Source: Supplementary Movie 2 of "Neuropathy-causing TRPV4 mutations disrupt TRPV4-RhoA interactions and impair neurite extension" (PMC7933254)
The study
TRPV4 is a calcium-permeable channel of the cell surface; some of its mutations cause inherited neuropathy. The authors study normal and mutant TRPV4 alongside RhoA, a regulator of the actin cytoskeleton, in cultured cells and flies.

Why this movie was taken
It follows RhoA activity when the mutant channel is stimulated; a companion movie shows wild-type TRPV4. The cells are a human HEK293-derived line (T-Rex) induced with tetracycline to express the neuropathy mutant TRPV4 R269C and transfected with the FRET biosensor RhoA2G. A TRPV4 blocker (HC067) was removed at the time of the experiment, and the TRPV4 agonist GSK101 (100 nM) was given at time 0. Left: normalized FRET (NFRET, FRET divided by donor intensity) in false colour, higher when RhoA is active; no colour key is shown, but blue appears low and red to white high. Right: mVenus fluorescence in grey, showing biosensor distribution. Confocal, one image every 5 s for 7 min; clock in min:s. No scale bar in the frames.

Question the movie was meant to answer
Does RhoA activity change after the agonist in cells with mutant TRPV4, and if so when, where and how strongly?

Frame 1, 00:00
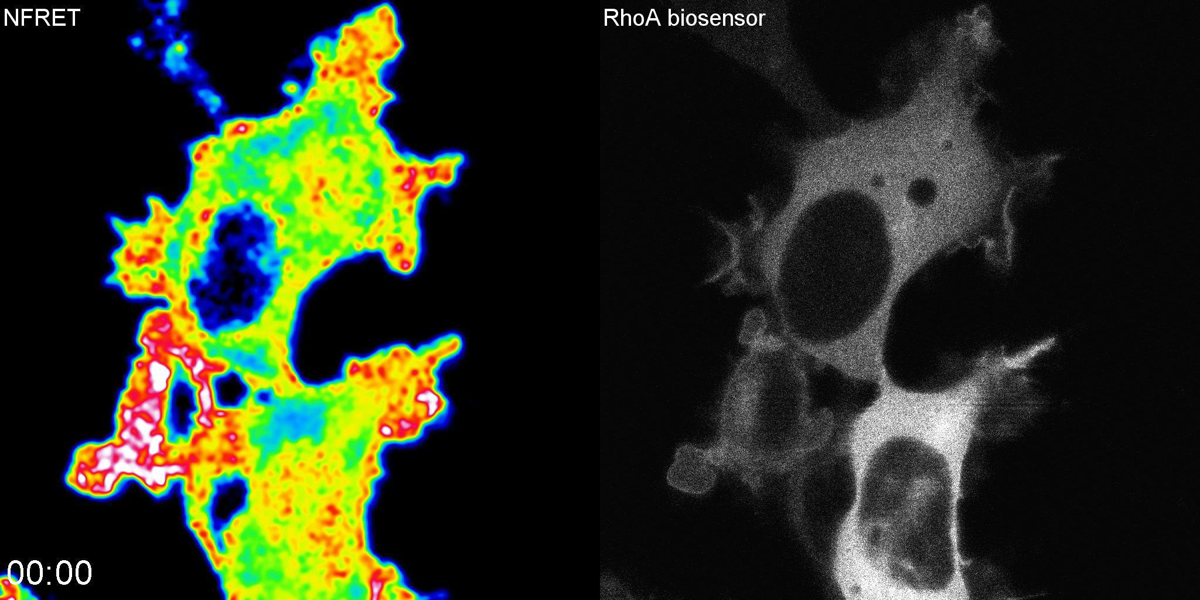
These HEK-derived cells carry TRPV4 R269C, a neuropathy mutant altered in the channel's cytoplasmic ankyrin-repeat domain. In other work such mutants pass excess calcium, probably why the cells were kept in the blocker HC067 until now. RhoA cycles between an inactive GDP form and an active GTP form, switched on by exchange factors and off by GTPase-activating proteins; active RhoA drives actin assembly and, through ROCK, myosin contraction. In RhoA2G, GTP-bound RhoA folds onto a Rho-binding domain and raises FRET. GSK101 will now open the channel, testing whether this changes RhoA activity and cell shape.

At time 0 the two large cells are spread and joined by a narrow contact, extending ruffled, spiky protrusions typical of a dynamic actin cortex. RhoA activity is already uneven: intermediate across the cell bodies and higher in protrusions and spots along the edge, where RhoA normally acts on cortical actin. The biosensor is cytoplasmic and largely excluded from the upper cell's nucleus, so low NFRET there reflects little sensor rather than inactive RhoA. A small, blebby neighbour has the highest NFRET; it may be contracting already, though its weak sensor signal makes the ratio less reliable. This frame is the baseline.

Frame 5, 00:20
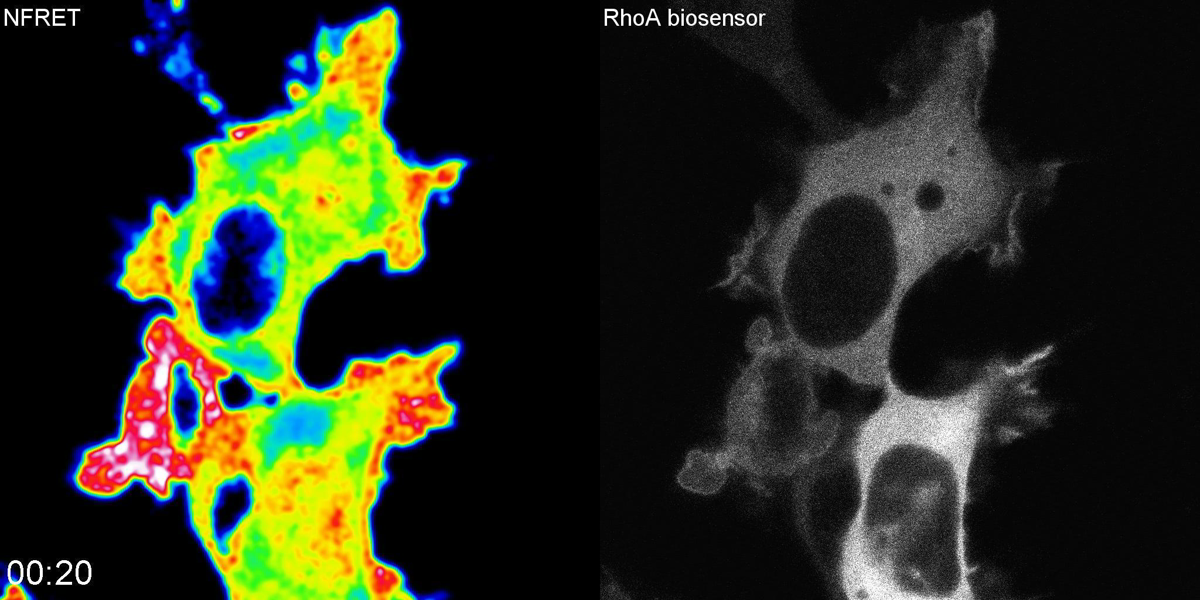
Twenty seconds after the agonist, RhoA has not yet been switched on across these cells. Both large cell bodies keep intermediate NFRET, and activity is still higher in the protrusions. The few hottest spots at the protrusion edges fade slightly, most clearly in the lower cell, but that is local and partly looks like smoothing of the ratio image, so I would not call it RhoA inactivation.

The actin-rich edges keep remodelling: the upper cell's ruffle beside the nucleus narrows and loses some spikes, while the lower cell's fan-like protrusion resolves into finger-like folds. Such turnover is ordinary for ruffles and need not be a response to GSK101. The cells stay spread and joined, with no sign of contraction.

Agonist mixing and residual HC067 may be delaying channel opening. Alternatively, calcium may already be entering without yet having changed the balance of RhoA's activators and inactivators; without a calcium reporter, the movie cannot distinguish these.

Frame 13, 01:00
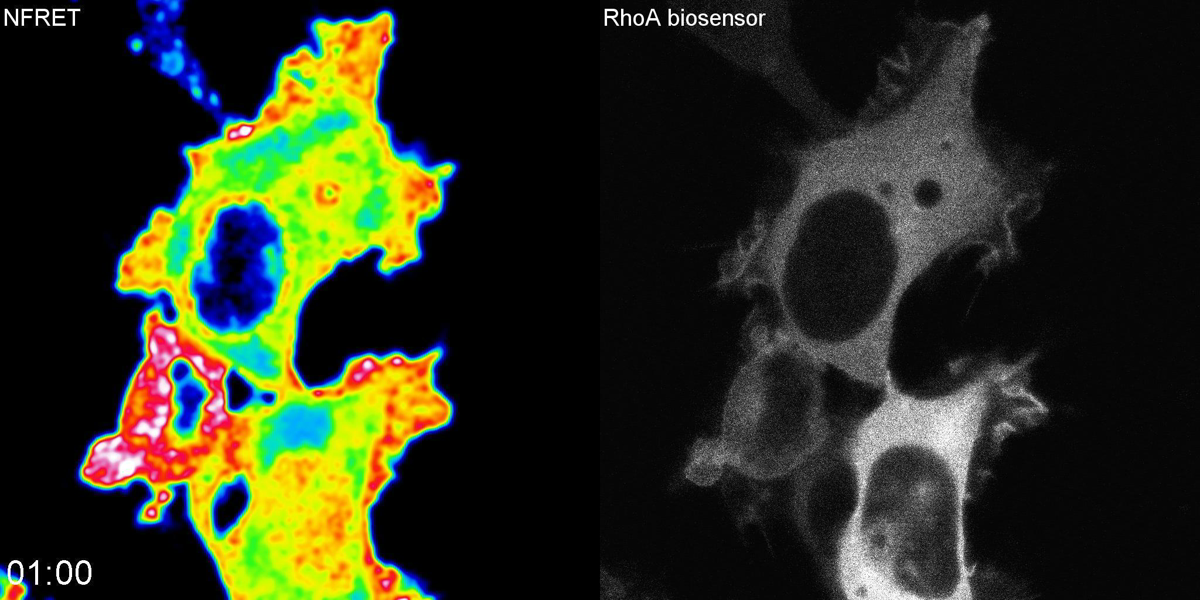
One minute after the agonist, RhoA still shows no cell-wide activation: both large cell bodies keep their intermediate NFRET, and both cells remain spread and joined. What changes is confined to the actin-rich edge. The upper cell builds ruffles along its margin beside the top protrusion, filling in gradually with moderately high NFRET, and the pre-existing hot spot on that margin becomes larger and stronger. Its side protrusion pulls in its spike and becomes blunter, while the lower cell's fan folds back slightly, with small foci of high NFRET along its edge.

Local RhoA activity probably accompanies this turnover, but thin, moving folds carry little sensor and make the ratio less certain. It could be an early calcium response or ordinary ruffling; its gradual, patchy course does not separate them.

The small neighbour draws in or crumples several blebs while its NFRET stays high, consistent with actomyosin contracting them, as RhoA-ROCK does in other blebbing cells.

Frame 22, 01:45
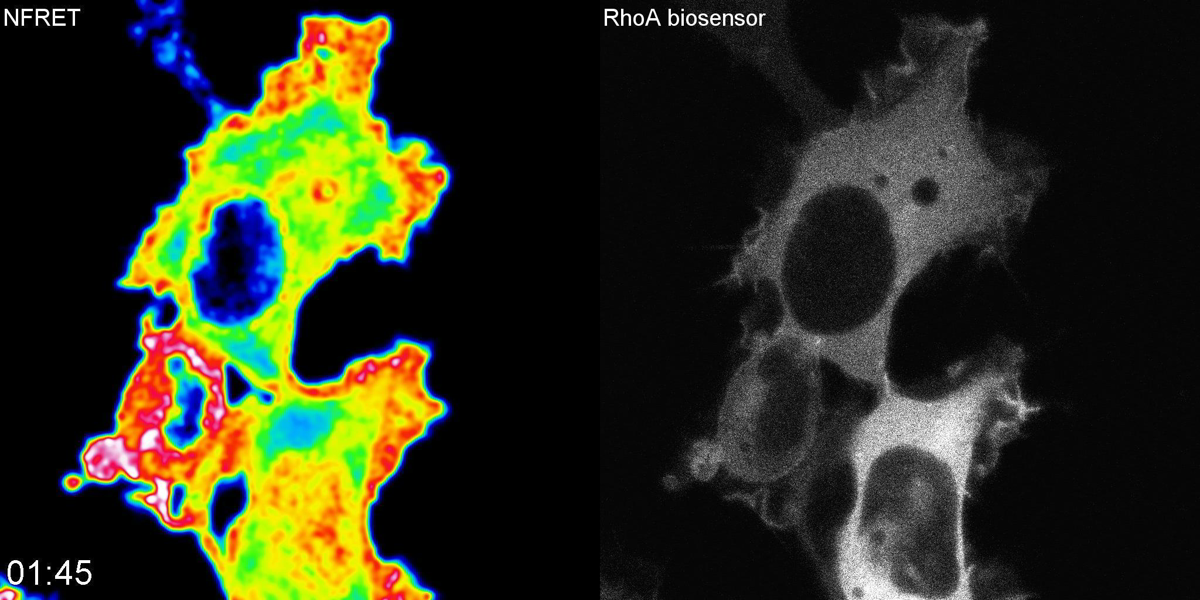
RhoA in the two large cells still shows no strong, cell-wide activation at 1:45. The upper cell body stays at intermediate NFRET; the lower one is at most slightly higher. RhoA activity instead shifts along the edges: the upper cell's marginal hot spot fades steadily while moderately high NFRET spreads through the neighbouring top protrusion, whose ruffles fill in. The lower cell's fan keeps about the same overall NFRET as its pointed corner pulls back; foci along its gap-facing margin strengthen until about 1:15 and then weaken. The upper cell's ruffle beside the nucleus narrows. Local activators and GTPase-activating proteins are probably redistributing active RhoA as actin turns over; whether calcium through R269C contributes is unclear.

The small neighbour starts to flatten and spread: its footprint grows by about a tenth since 1:00 while NFRET in its body falls somewhat but remains the highest here. It still blebs, rounding up its large bleb, pushing out a tiny one beyond it by about 1:30 and extending a new loop below. Blebbing needs cortical contraction, so tension probably persists locally while it eases overall as RhoA activity declines. The large cells remain spread and joined, without comparable contraction.

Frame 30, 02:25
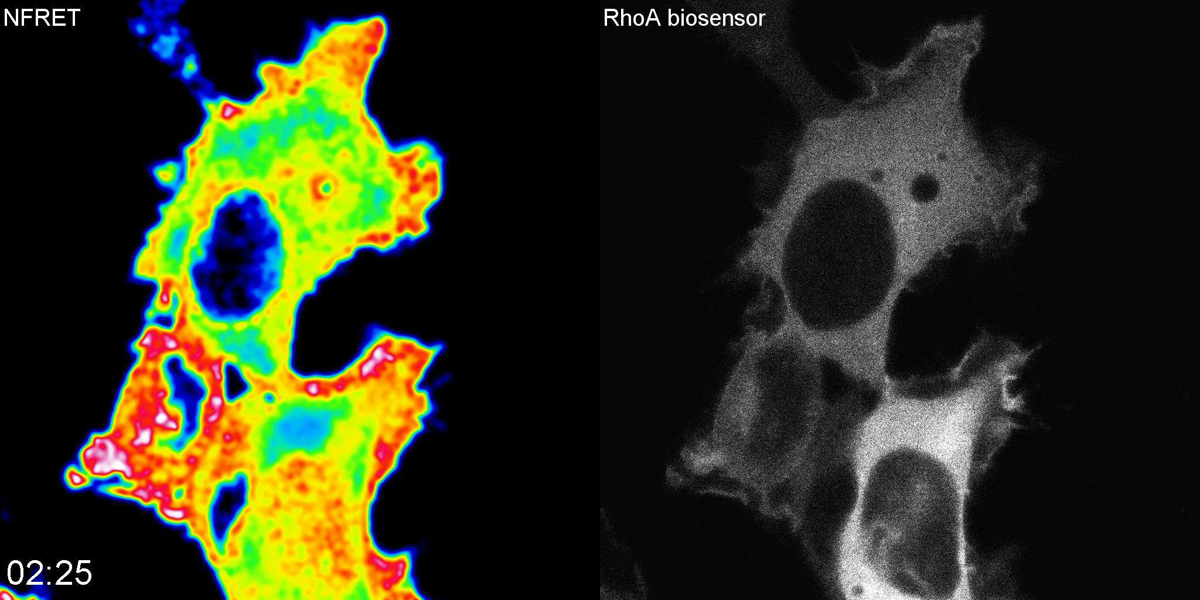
RhoA is still not switched on across the large cell bodies; its activity instead becomes more focal at their edges. In the lower cell, small active foci along the fan and the concave margin leading to the contact strengthen, and by about 2:20 one fan focus is among the hottest sites. A ruffle builds along the same margin, so local exchange factors are probably activating RhoA where actin is being reorganized, although folded membrane makes the ratio less certain.

The upper cell gradually narrows its top protrusion to a point, with slightly lower NFRET there, and draws in the ruffle beside its nucleus. Its marginal hot spot returns by 2:20, while a small new protrusion emerges nearby from about 2:00. This could be early, patchy calcium-driven signalling or continued ruffling.

The small neighbour closes its lower loop and flattens its large bleb; NFRET around its nucleus falls somewhat, perhaps as cortical tension eases. The large cells remain spread and joined.

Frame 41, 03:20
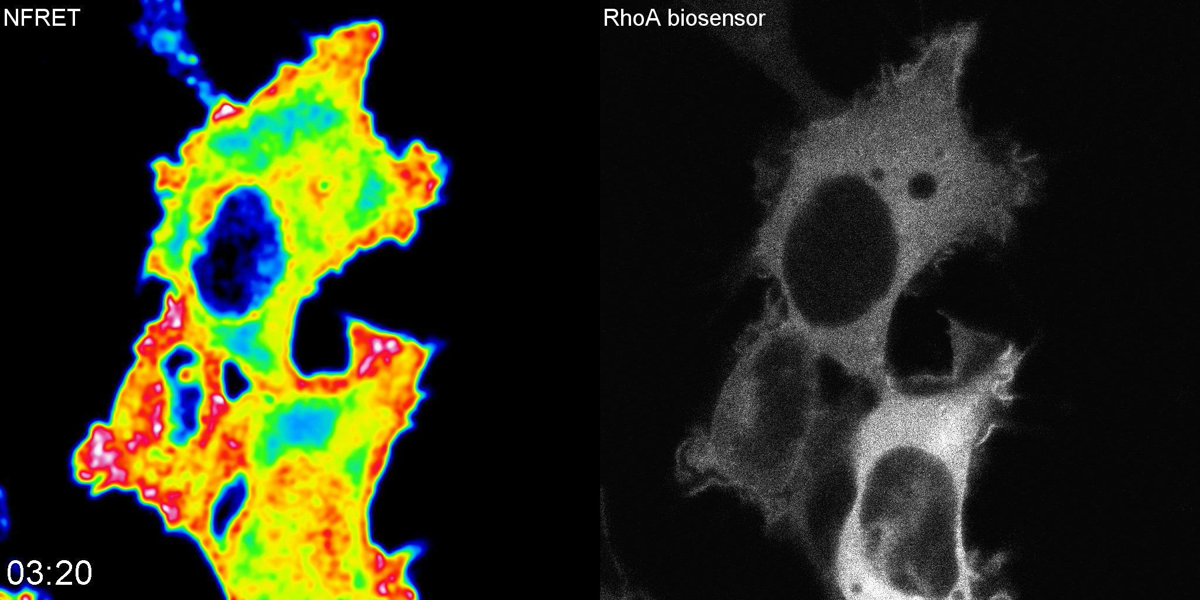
More than three minutes after the agonist, RhoA still has not switched on throughout either large cell body; active RhoA keeps relocating along the edges. The lower cell gradually extends a thin, pointed sheet from its fan over the gap between the cells. RhoA foci along the concave margin, strong until about 3:00, then fade quickly, leaving activity concentrated in the fan's tip, probably following local actin assembly and folding.

The upper cell's side protrusion crumples into short spikes and its top margin straightens, while the small protrusion beside its nucleus widens and gains NFRET. Its marginal hot spot persists, making a brief fluctuation less likely there. None of this yet amounts to whole-cell contraction, and calcium-driven signalling remains indistinguishable from ordinary ruffling.

The small neighbour takes in its outlying bleb by about 3:00, and a high-NFRET process fills in toward the upper cell. It is now flatter and more spread, with a footprint more than a quarter larger than at 0:20, while NFRET elsewhere in its body declines slightly; together these fit easing cortical tension, though they do not prove it.

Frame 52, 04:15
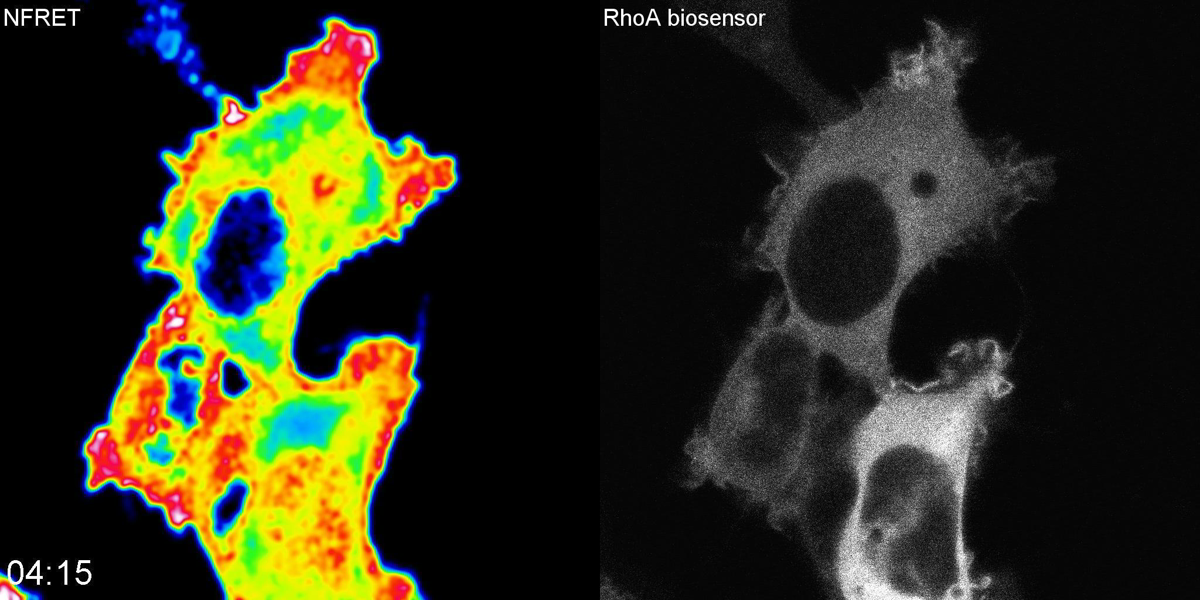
RhoA activity is rising along more of the upper cell's edge, though neither large cell body has switched on. From about 3:40 the upper cell's pointed top protrusion blunts and gathers into crumpled folds, while its NFRET climbs steadily from moderate to among the highest in this cell. The side protrusion gains NFRET more slowly and the marginal hot spot persists. Active RhoA is probably driving cortical actin assembly and ROCK-dependent tension that turns thin sheets into ruffles, but the folding itself could also bias the ratio.

The lower cell does the opposite: it draws its sheet back from the gap between the cells, folds it into ruffles and leaves a fine strand, probably a retraction fibre. The fan's strongest RhoA foci fade after about 3:55, so RhoA may have peaked before or during retraction and then been switched off locally.

The small neighbour pulls in its outer corner slightly and loses some foci there. Opposite trends at different protrusions still argue for local control rather than a uniform calcium-driven response.

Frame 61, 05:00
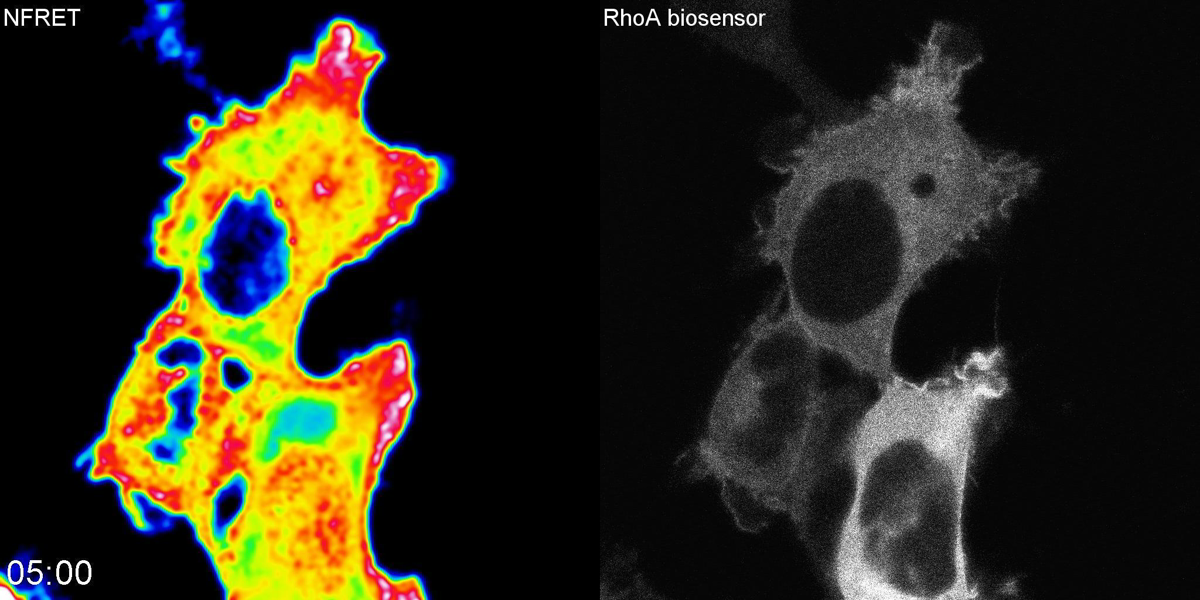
RhoA activity now begins to rise across the upper cell body, the first sign of a broader response. Its low-NFRET cytoplasmic patches shrink slowly from about 4:30, then the body climbs clearly from about 4:45 to 5:00. Over the same seconds the biosensor leaves the cytoplasm around the nucleus, which dims by more than a tenth, and begins to pick out the cell margin; the faint nuclear signal does not dim, so bleaching is an unlikely cause. Second-generation Rho sensors like this one stay sensitive to the cytosolic chaperone RhoGDI (PMC4766498), so RhoA is probably moving onto the membrane as it loads GTP. Calcium entering through R269C may be tipping the balance toward Rho activators. In a companion recording of such mutant cells with a calcium dye, calcium itself rises only minutes after the agonist and RhoA follows within about a minute, so the delay here probably lies mostly before calcium entry.

The lower cell reactivates RhoA along the fan's outer edge, from scattered foci at about 4:30 to a nearly continuous strong band by 5:00, while its body rises only modestly. This weakens my earlier argument from opposite trends: both cells are now rising, most strongly at their cortex. Neither shows obvious contraction yet.

The small neighbour instead loses NFRET at its outer corner while a thin, bright-rimmed sheet spreads below it from about 4:40 and swells into a bleb-like loop by 5:00.

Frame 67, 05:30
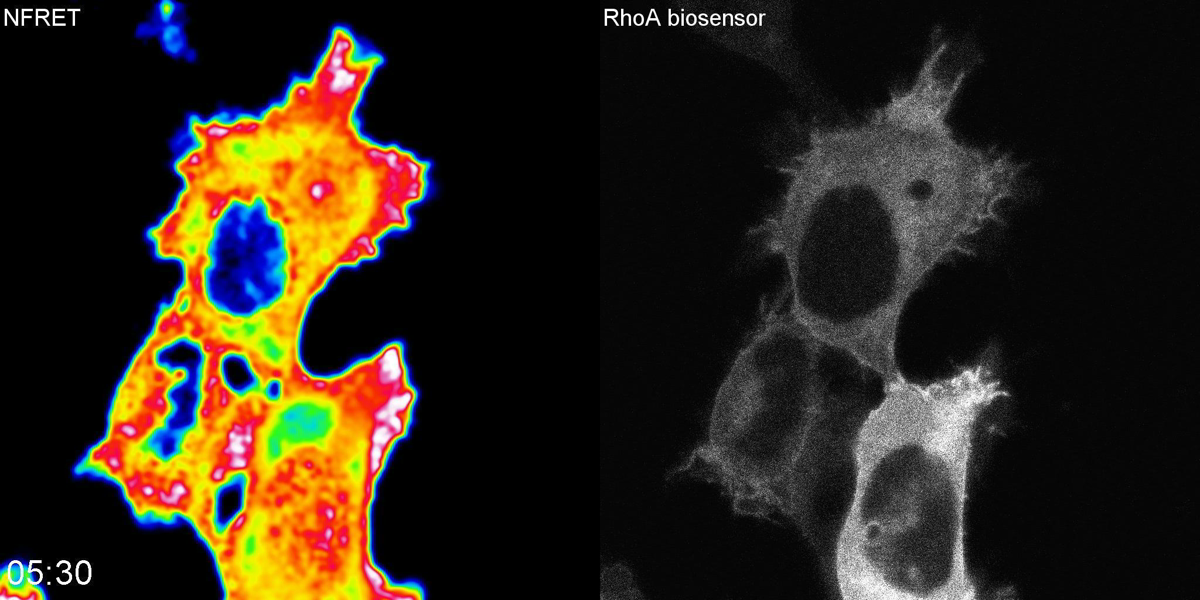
RhoA activation keeps spreading through both large cells, and the upper one is now pulling in. NFRET in the upper body rises steadily, leaving only small low patches above and below the nucleus, and the lower cell's body now climbs at least as much. In the upper cell the top protrusion narrows to a strongly active core, and the side one withdraws its tip and breaks into short spikes, probably because ROCK-driven myosin tension is retracting the sheets while adhesions hold some points. The upper cell's footprint has shrunk by several percent since 4:40 and the gap where the three cells meet begins to widen, so the contraction is real though far from rounding. The sensor continues to drain from the cytoplasm around the nucleus and to outline the margin. The hot spot beside the nucleus overlies a sensor-poor vacuole, making its ratio unreliable.

The lower cell's fan sustains and strengthens its active band. Sustained activity in both cells fits a delayed calcium response better than brief ruffling, but does not prove it.

The small neighbour reverses its decline: it takes in the lower loop by about 5:30 as NFRET climbs along that margin, suggesting that RhoA is helping rebuild a contractile cortex there. The thin region between it and the lower cell, whose owner is unclear, also gains strong foci.

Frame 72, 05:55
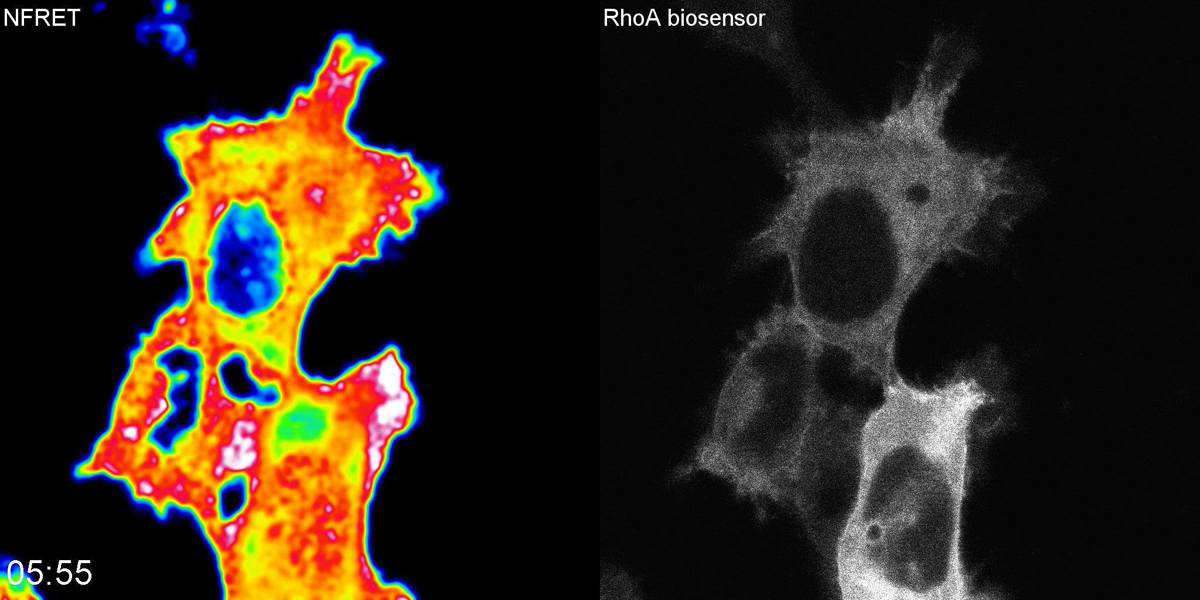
RhoA activation is levelling off in both large cell bodies, while the contraction it probably drives reaches its fullest extent. NFRET in the upper body rises only slightly more and the lower body is flat; foci in the upper cell's top and side protrusions have begun to thin out. The upper cell's footprint bottoms out near 5:40, about a tenth below its 4:40 value, and the gap where the three cells meet has nearly doubled since 5:00, so the cells have pulled away from one another there without rounding.

New edges are already appearing. From about 5:45 the upper cell extends a lobe at its upper corner, which fills in with rising NFRET, and fringes spread beyond the side protrusion and the protrusion beside the nucleus. Active RhoA stays in foci just behind these edges. Probably Rac-driven actin assembly advances the membrane while RhoA organizes the contractile cortex behind it, although thin, sensor-poor sheets can read falsely low. In the lower cell the fan's active band broadens and strengthens, and by 5:55 a thin, dim sheet starts to push out beyond it.

The small neighbour contracts as its NFRET climbs: its footprint shrinks by about a tenth, its upper margin draws back, and small round blebs bud there by 5:50-5:55. Rising RhoA, shrinkage and blebbing together fit renewed actomyosin tension, though calcium's role remains inferred. The strip between it and the lower cell becomes very hot.

